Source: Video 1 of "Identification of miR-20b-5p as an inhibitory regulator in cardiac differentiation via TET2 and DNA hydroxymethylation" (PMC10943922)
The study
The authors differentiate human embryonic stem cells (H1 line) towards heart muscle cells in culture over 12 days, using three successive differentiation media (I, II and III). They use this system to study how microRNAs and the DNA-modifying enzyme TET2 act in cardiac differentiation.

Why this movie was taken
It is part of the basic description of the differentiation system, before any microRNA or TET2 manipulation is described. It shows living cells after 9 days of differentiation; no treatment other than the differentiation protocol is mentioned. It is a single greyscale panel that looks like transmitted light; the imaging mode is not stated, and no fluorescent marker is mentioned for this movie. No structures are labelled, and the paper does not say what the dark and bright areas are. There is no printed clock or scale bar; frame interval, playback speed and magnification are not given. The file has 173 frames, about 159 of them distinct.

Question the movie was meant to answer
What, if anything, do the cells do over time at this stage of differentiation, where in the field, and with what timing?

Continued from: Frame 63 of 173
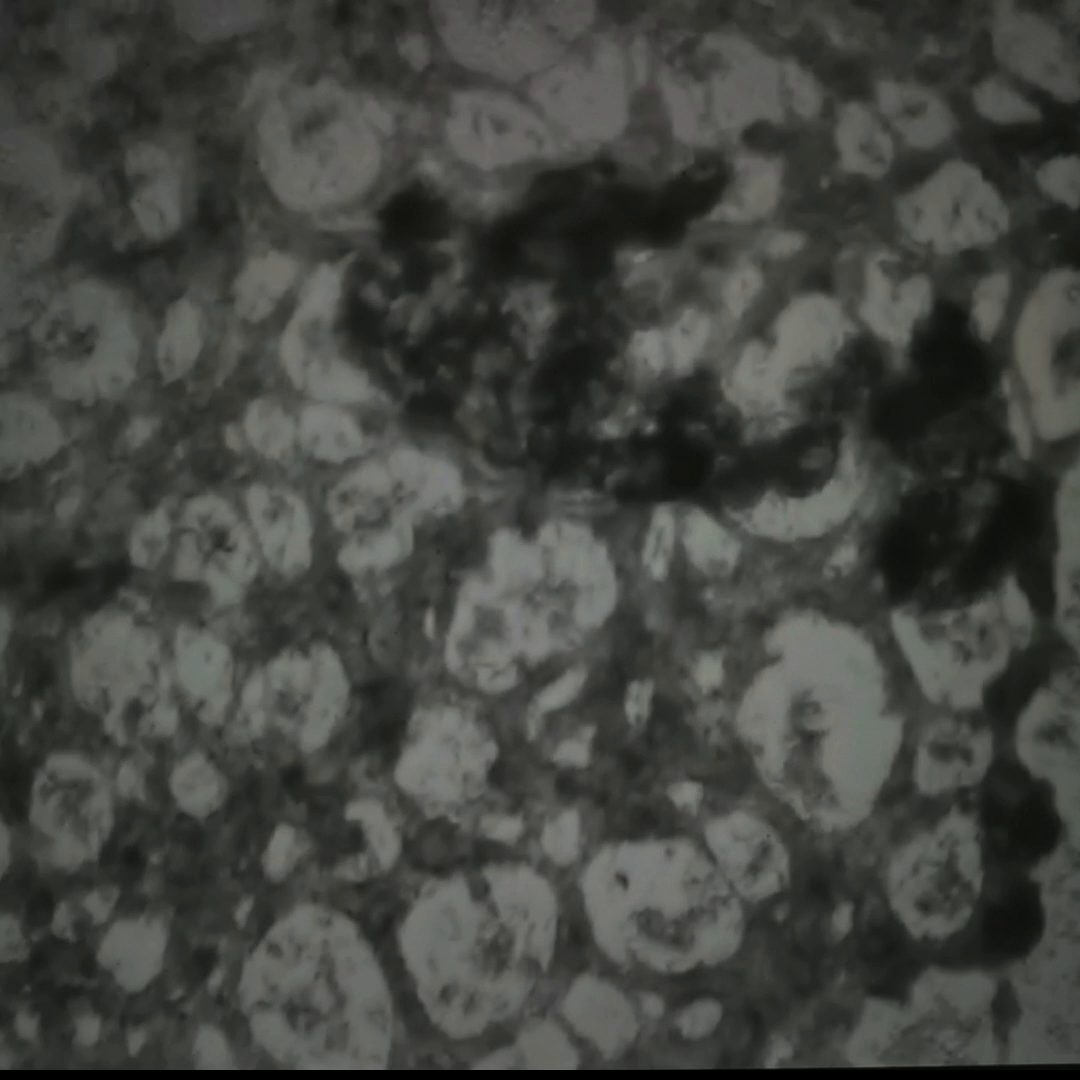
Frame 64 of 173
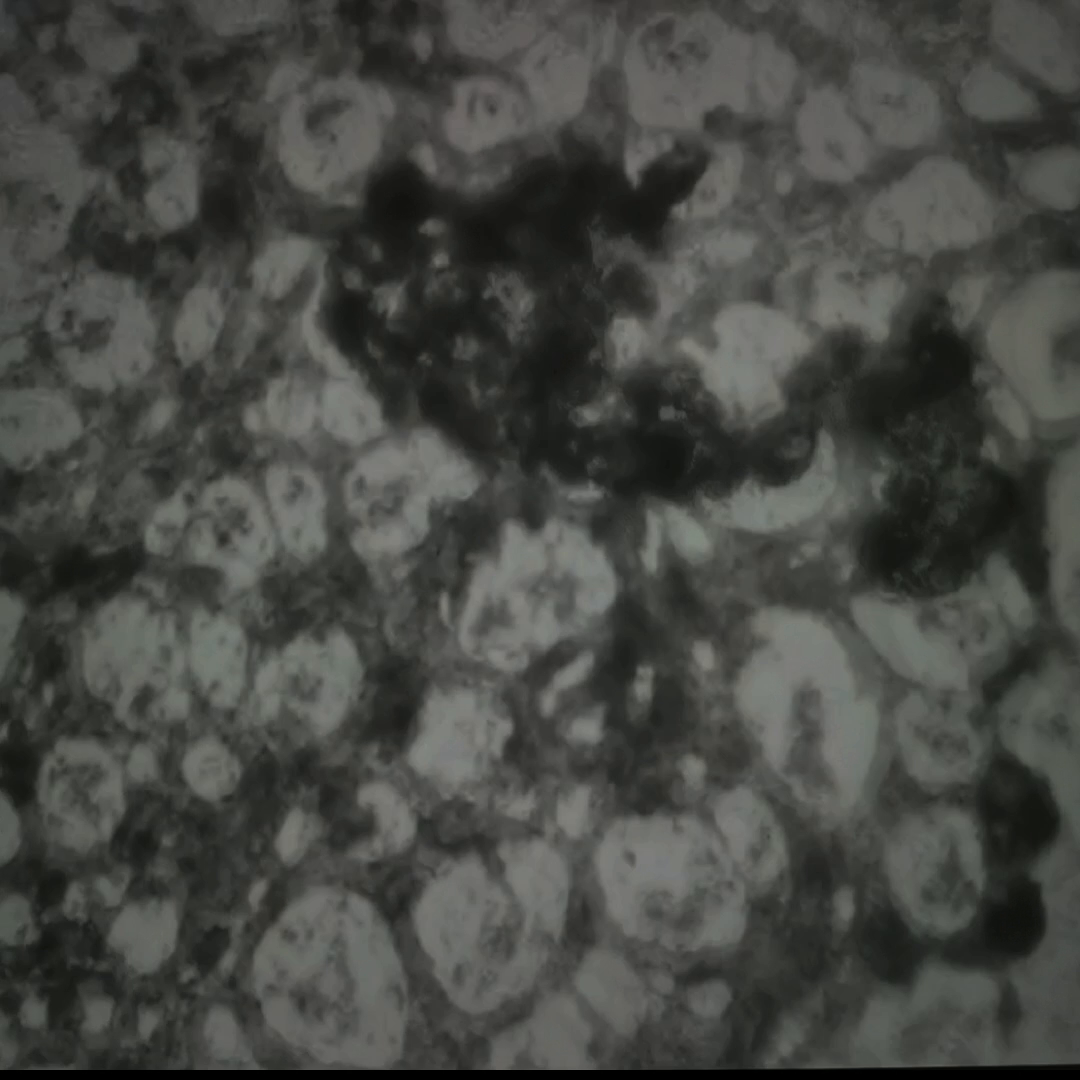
The tissue is suddenly at a later stage of its cycle, more probably because the recording skipped part of the beat than because the cells jumped. The second mass and the sheet beyond the large mass's opposite flank have moved inward together. That flank's broad gap has closed to a slit, the gap between the masses is compact and rounded, and tissue projects into the large rounded gap below. Tissue in the middle barely moves, so the sheet is shortened toward a central zone, not simply shifted by the camera.

In the previous cycle the upper-right pull, the convergence between the masses and the flank closure followed one another over roughly ten frames, so a slit was expected around frame 71–73. Here the stages between are missing, worth about six to eight frames, and the brightness and sharpness of the whole field change in the same step, which no contraction would cause. A premature or more synchronous beat could bring the stages together, but it would not explain that.

The contracted shape is close to that of earlier beats and supports reversible, repeated contraction. This step cannot measure contraction speed, activation order or rhythm irregularity.

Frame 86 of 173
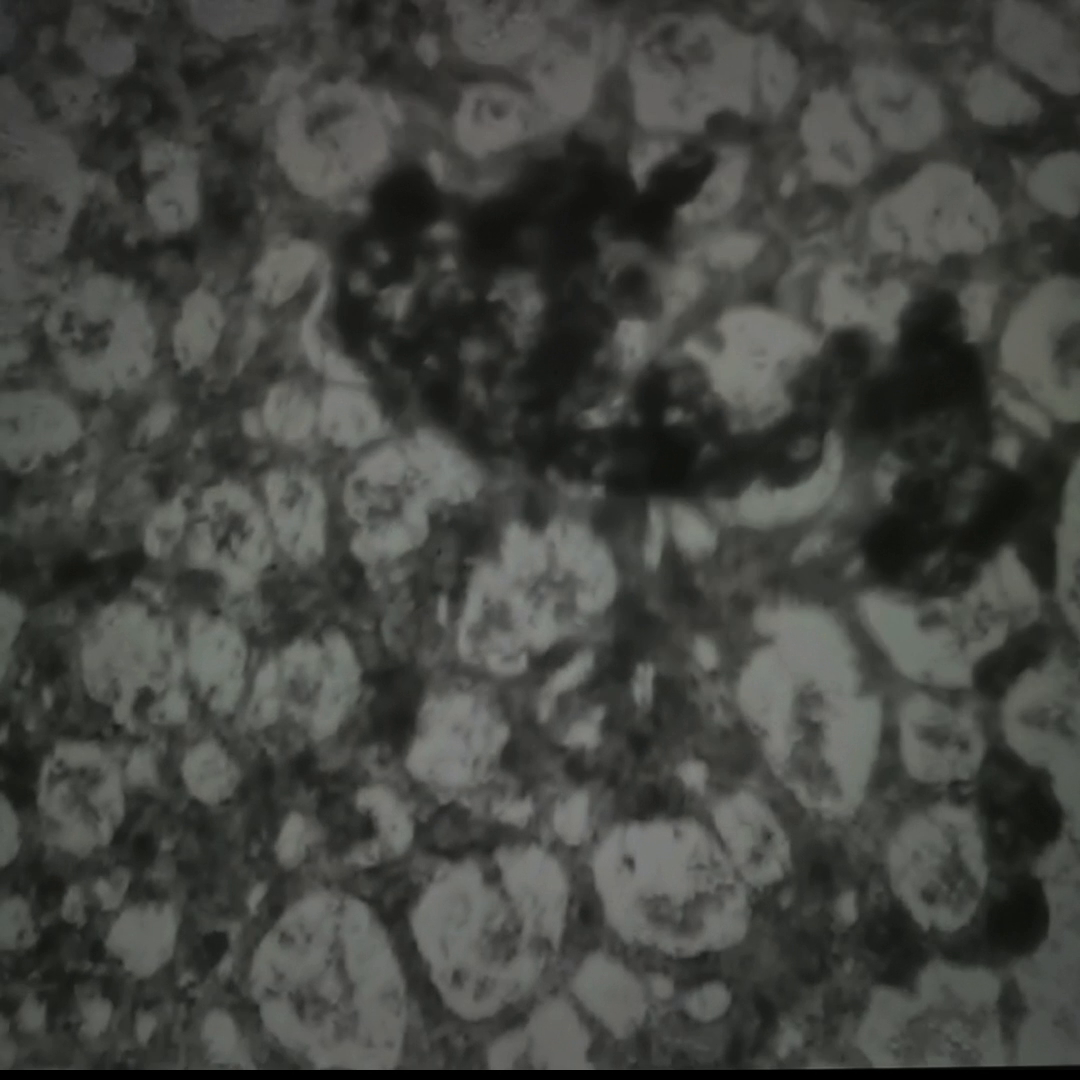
The sheet completes another turn of its contraction cycle, returning at frame 86 to roughly the shape it had at frame 64, 22 frames earlier. The flank is most pinched at about frame 67 and reopens over the next few frames. Compression then passes below the mass (69–71), to the lower left (73) and to the tissue beyond the second mass (74–76), while the second mass is pulled up and outward and the gap between the masses becomes oblique. The upper-right gaps are smallest near 80, those between the masses near 83, and those above the large mass at 86, when the flank is narrowing again.

The flank closure at 67 came only 16 frames after the last one, yet the order and length of the turn that follows are normal. That favours skipped footage at frame 64 over a real change in rhythm, although an early beat that reset the source could look similar.

Coupled cardiomyocytes are probably following the same circulating route as before, each region recovering before the wave comes round again. Slight differences in the crescent and lower gaps could reflect a small phase offset or the change in focus, not a weaker beat.

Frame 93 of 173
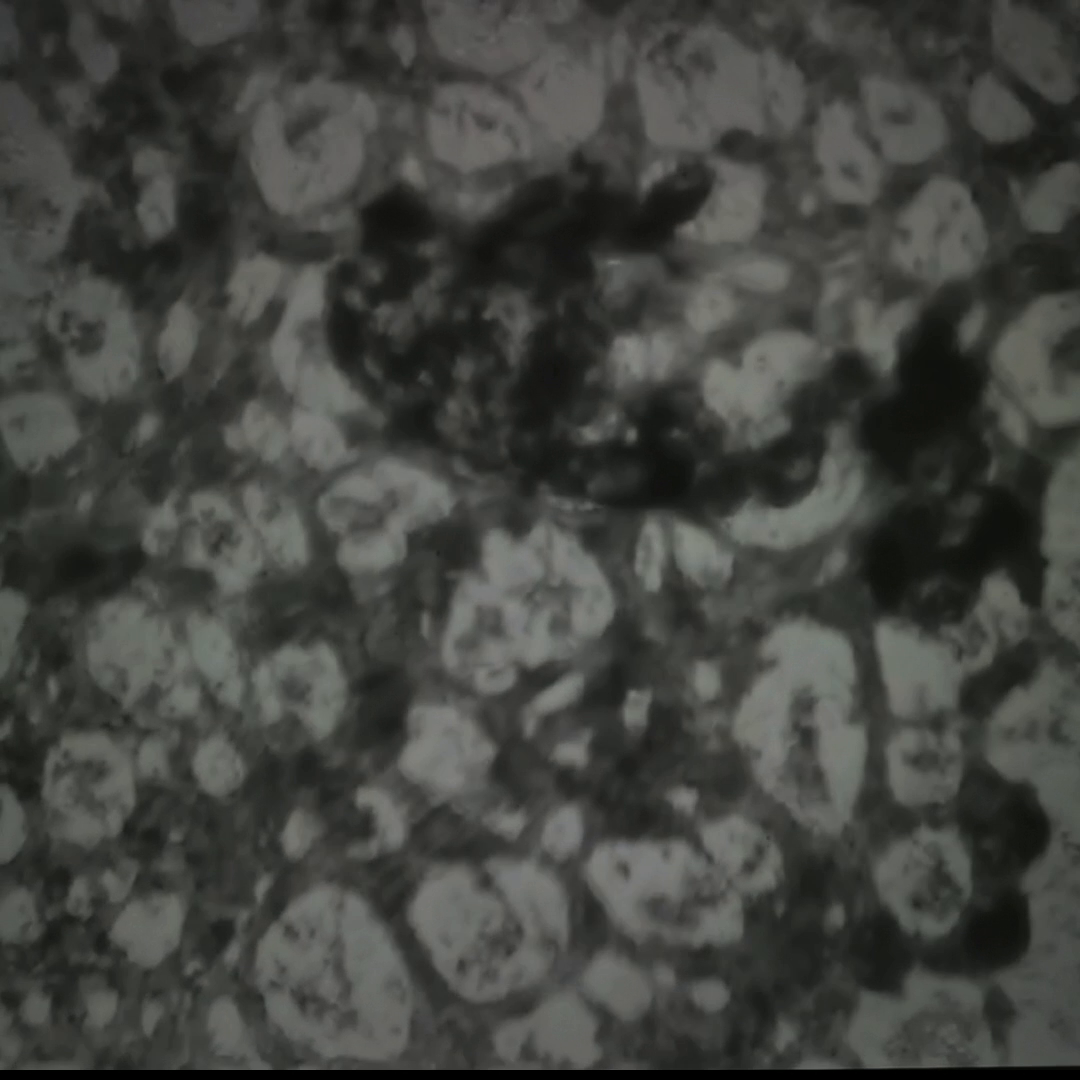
Contraction passes from the large mass's flank to the tissue below while the flank relaxes behind it. The flank gap goes on narrowing to about frame 89, then reopens into a broad gap, mostly between 89 and 91, and has nearly settled by 93. The previous flank closure was near 67, so this agrees with a regular 22-frame beat. The rounded gaps below the mass become smallest in turn at about 90–93, just as the flank lets go. Falling calcium and detaching cross-bridges would free the flank cells, after which stretched neighbours recoil.

Beyond the large mass, the second mass sinks away and the crescent gap widens. The gap beneath the second mass changes from a wedge to a narrower, squarer space as the dark clumps at the lower right move inward, and the tissue strand beside it swings nearly upright. Load is therefore handed on, not just released. Later-activated cells at the lower right are probably shortening, as expected of a wave moving around the masses; rebound of released tissue could add to this, and motion alone cannot separate them.

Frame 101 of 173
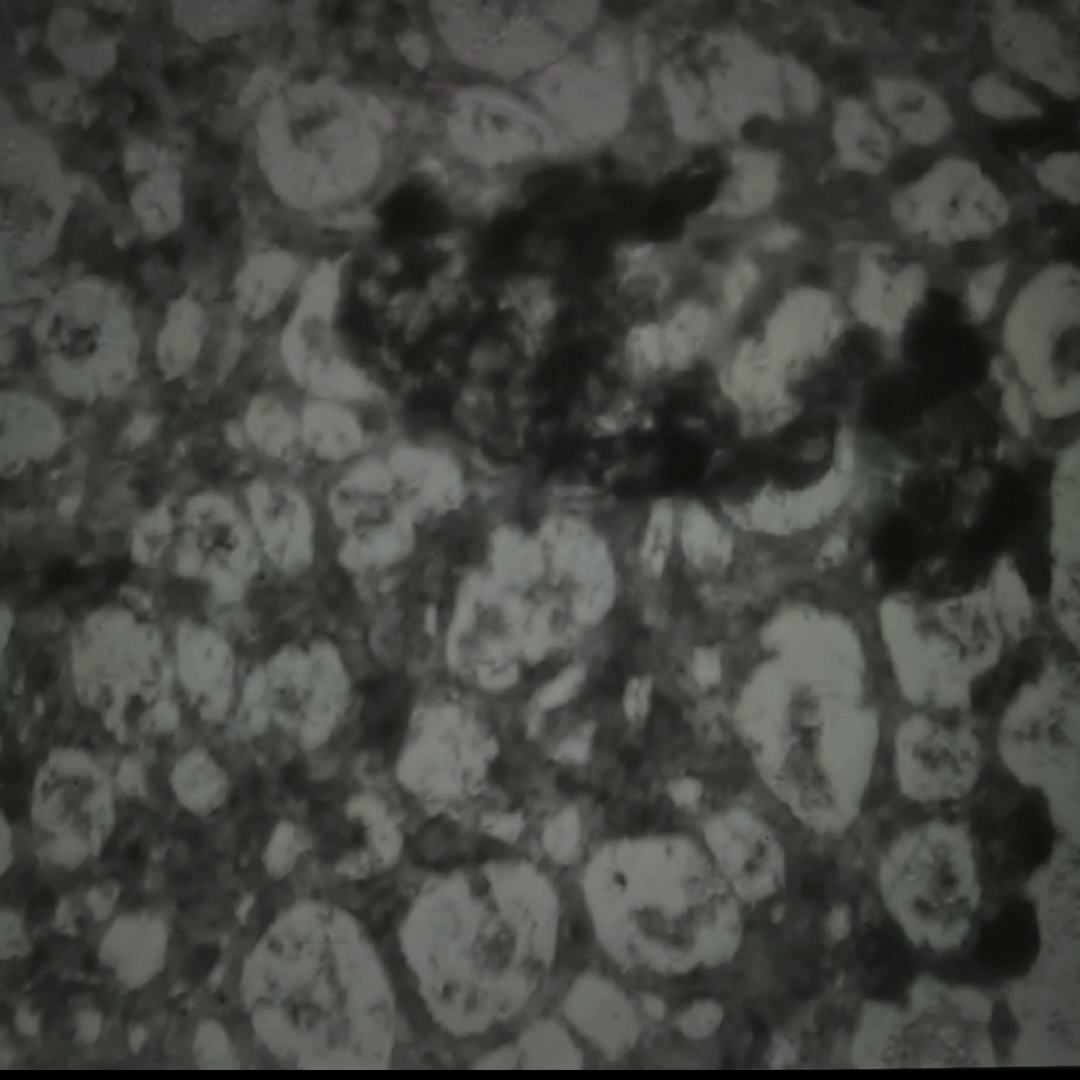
The contraction leaves the lower sheet and travels up beyond the second mass to the upper right, while the part beside the large mass stays relaxed and its flank gap is at its widest. Gaps at the lower left are smallest at about frames 95–97, those beyond the second mass at 96–97, and the uppermost at 101. The second mass moves up and outward, mostly between frames 94 and 97, and then more slowly. The squarer space beneath it is drawn back into a wedge and the gap between the masses lengthens obliquely. Tissue at the lower left shifts the opposite way, so the sheet is being stretched.

The upper-right gaps were last smallest near frame 80, so this arrives about 21 frames later, as expected. The rhythm after the frame 64 jump is therefore steady, which fits skipped footage but cannot exclude a single reset.

Cardiomyocytes at or beyond the upper right probably shorten here and load neighbours that are not yet contracting, which yield through junctions and matrix. Because the lower sheet contracted just before, they look like the next cells on a circulating route, not the first of a new beat. Convergence between the masses is not yet complete, and activation is still inferred only from motion.

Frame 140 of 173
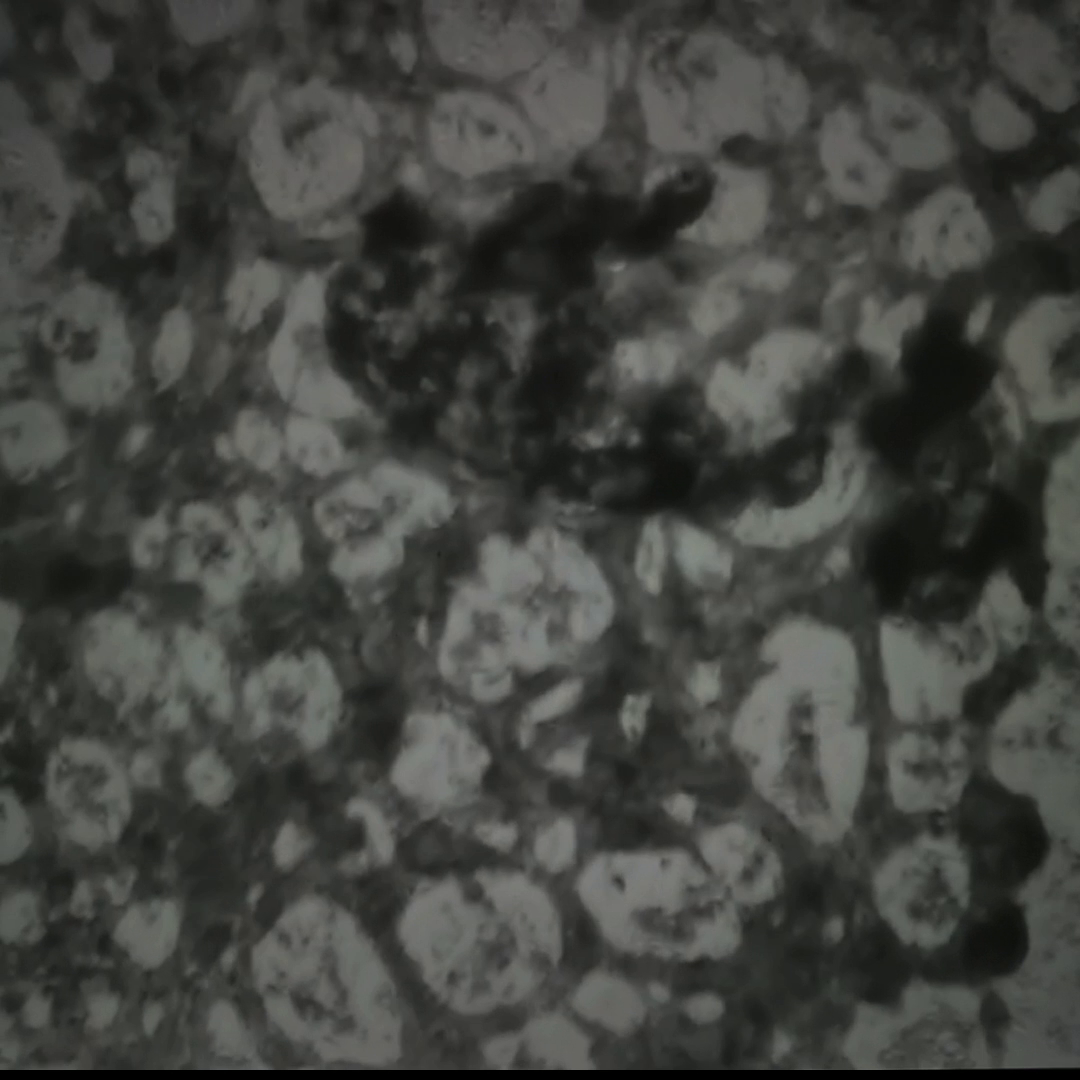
The contraction circles the sheet again and again with no visible loss of strength, connection or recovery. The turn under way at 101 goes on between the masses (104), above the large mass (108), to the flank (112), below it (115–118) and to the lower left (118). The next passes beyond the second mass (120–121), the upper right (124), between the masses (129), above (132), the flank (134) and below (137–139). By 140 the tissue is close to its frame 118 shape. Flank closures at 112 and 134 are 22 frames apart, so each region shortens and recovers once per turn.

Convergence and flank closure look more tightly grouped in the second turn only because frames 126, 128 and 129 repeat their predecessors and frame 131 then jumps ahead by about two or three frames. The order is unchanged, so recruitment of the cells need not have varied.

The steady handing-on of contraction, with no rest of the whole sheet, fits excitation circulating through coupled early cardiomyocytes and calcium being cleared locally between passes. Each region probably relaxes just in time for the next arrival. The motion still cannot exclude a pacemaker with a long, curved spread.

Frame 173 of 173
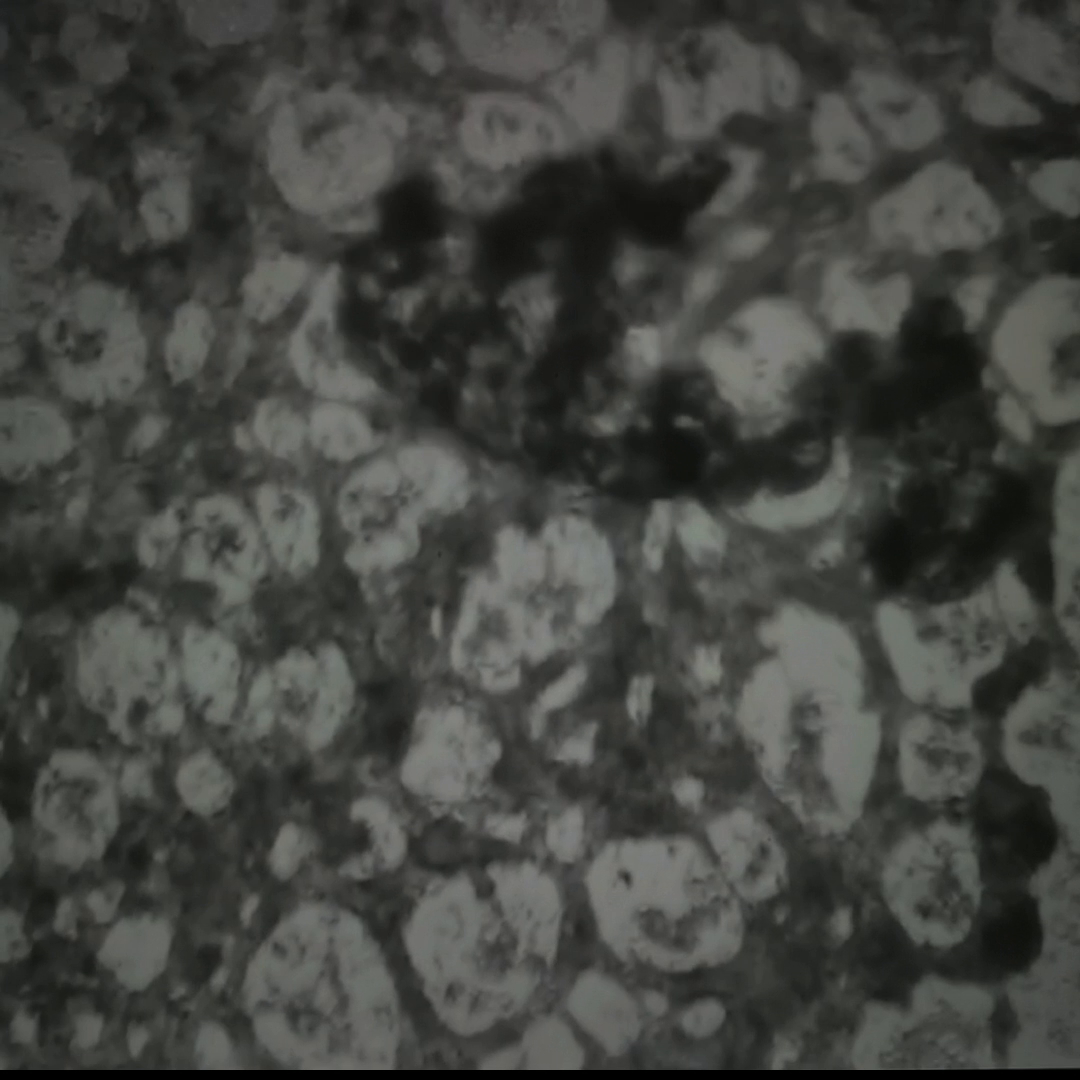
The sheet is still beating at the end of the recording, which stops partway into another contraction. Compression passes beyond the second mass at about frames 142–143, the upper right at 146, between the masses at 150 and above the large mass at 153. The flank closes to a slit at about 157 and reopens from 159, and the tissue below follows at 159–161. By 162 the sheet again resembles its relaxed frame 140 shape. The second mass is then drawn upward around 167, and by 173 the gap between the masses is round again, much as at 150–151. The flank is narrowing but still open, so this last beat is unfinished.

Another 22-frame return in the same order, with no visible weakening or tearing, best fits excitation that keeps circling the dense masses through electrically coupled early cardiomyocytes. A single pacemaker firing at a fixed rate remains possible, but its beat would have to take nearly a whole cycle to cross the field and end beside where it began.

The movie shows spontaneous, coordinated, reversible contraction at day 9, strongest around the dense masses. Cell identity, the electrical path and the rate in real time remain unproven.

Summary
By day 9, this sheet behaves as a mechanically connected, spontaneously beating tissue, as expected of immature cardiomyocytes. In such cells generally, action potentials admit calcium, myosin shortens sarcomeres, junctions pass the force on, and calcium removal lets the tissue relax.

The contraction travels. In every cycle, pale gaps close in the same order: above the large dense mass, on its flank, below it, at the lower left and beyond the second mass, at the upper right, between the masses, and above again. In one cycle these closures fall at frames 86, 89, 90–93, 95–97, 101, 104 and 108. Compression so makes one anticlockwise turn around the masses per beat, about eight turns in all. Most gaps lose roughly 15–35% of their area and reopen. The movement slows and quickens but never stops, because some region is always shortening while another relaxes.

The lower edge of the second mass reaches its lowest point near frames 10, 32, 54, 69, 92, 114, 137 and 159, about 22 frames apart except for one 15-frame interval containing the frame 64 jump. The recording ends partway into another contraction, without visible tearing or weakening.

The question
The movie clearly answers whether and where the cells act: the sheet contracts and relaxes repeatedly without visible stimulation. Frames 35/57, 64/86, 118/140 and 151/173 show similar shapes one cycle apart. Movement is strongest around and between the dense masses, especially toward the upper right, but nearly the whole field takes part, each region at its own moment.

Timing is answered partly. The cycle is about 22 frames, but without a frame interval there is no beat rate. Repeated frames (1–3, 58, 126, 128–129 and others) and jumps near 36, 64 and 131 limit estimates of contraction speed. Motion alone does not prove cardiomyocyte identity, and the electrical source is not recorded.

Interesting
1. The contraction appears to circulate around the dense masses. Re-entry would explain the closed order and the lack of a resting phase; circulating waves arise spontaneously in closed loops of human stem-cell-derived cardiomyocytes [PMC7070090, PMC10850789]. A pacemaker beside a line of block could look alike, and uneven attachment to a rigid surface also puts regions out of step [PMC9299844]. I am confident of the order, moderately so of re-entry. Voltage or calcium imaging, and a single well-timed stimulus that should stop or reset a circulating wave, would decide.

2. One cycle is short, about 15–16 frames, and the usual spacing then resumes. A premature beat that reset the rhythm could do this. Skipped footage is much more likely, because brightness and sharpness of the whole field change in the same step. Confidence in a biological cause is low; original timestamps would test it.

3. The dense masses shift while the gaps beside them deform strongly. They may be contractile clusters, or stiff, poorly conducting obstacles that concentrate strain and perhaps anchor a circulating wave. The large mass itself deforms little, which fits an obstacle, but a thick contractile cluster is not excluded. Troponin and α-actinin staining with viability dyes, local calcium imaging, and laser cuts around a mass could decide.

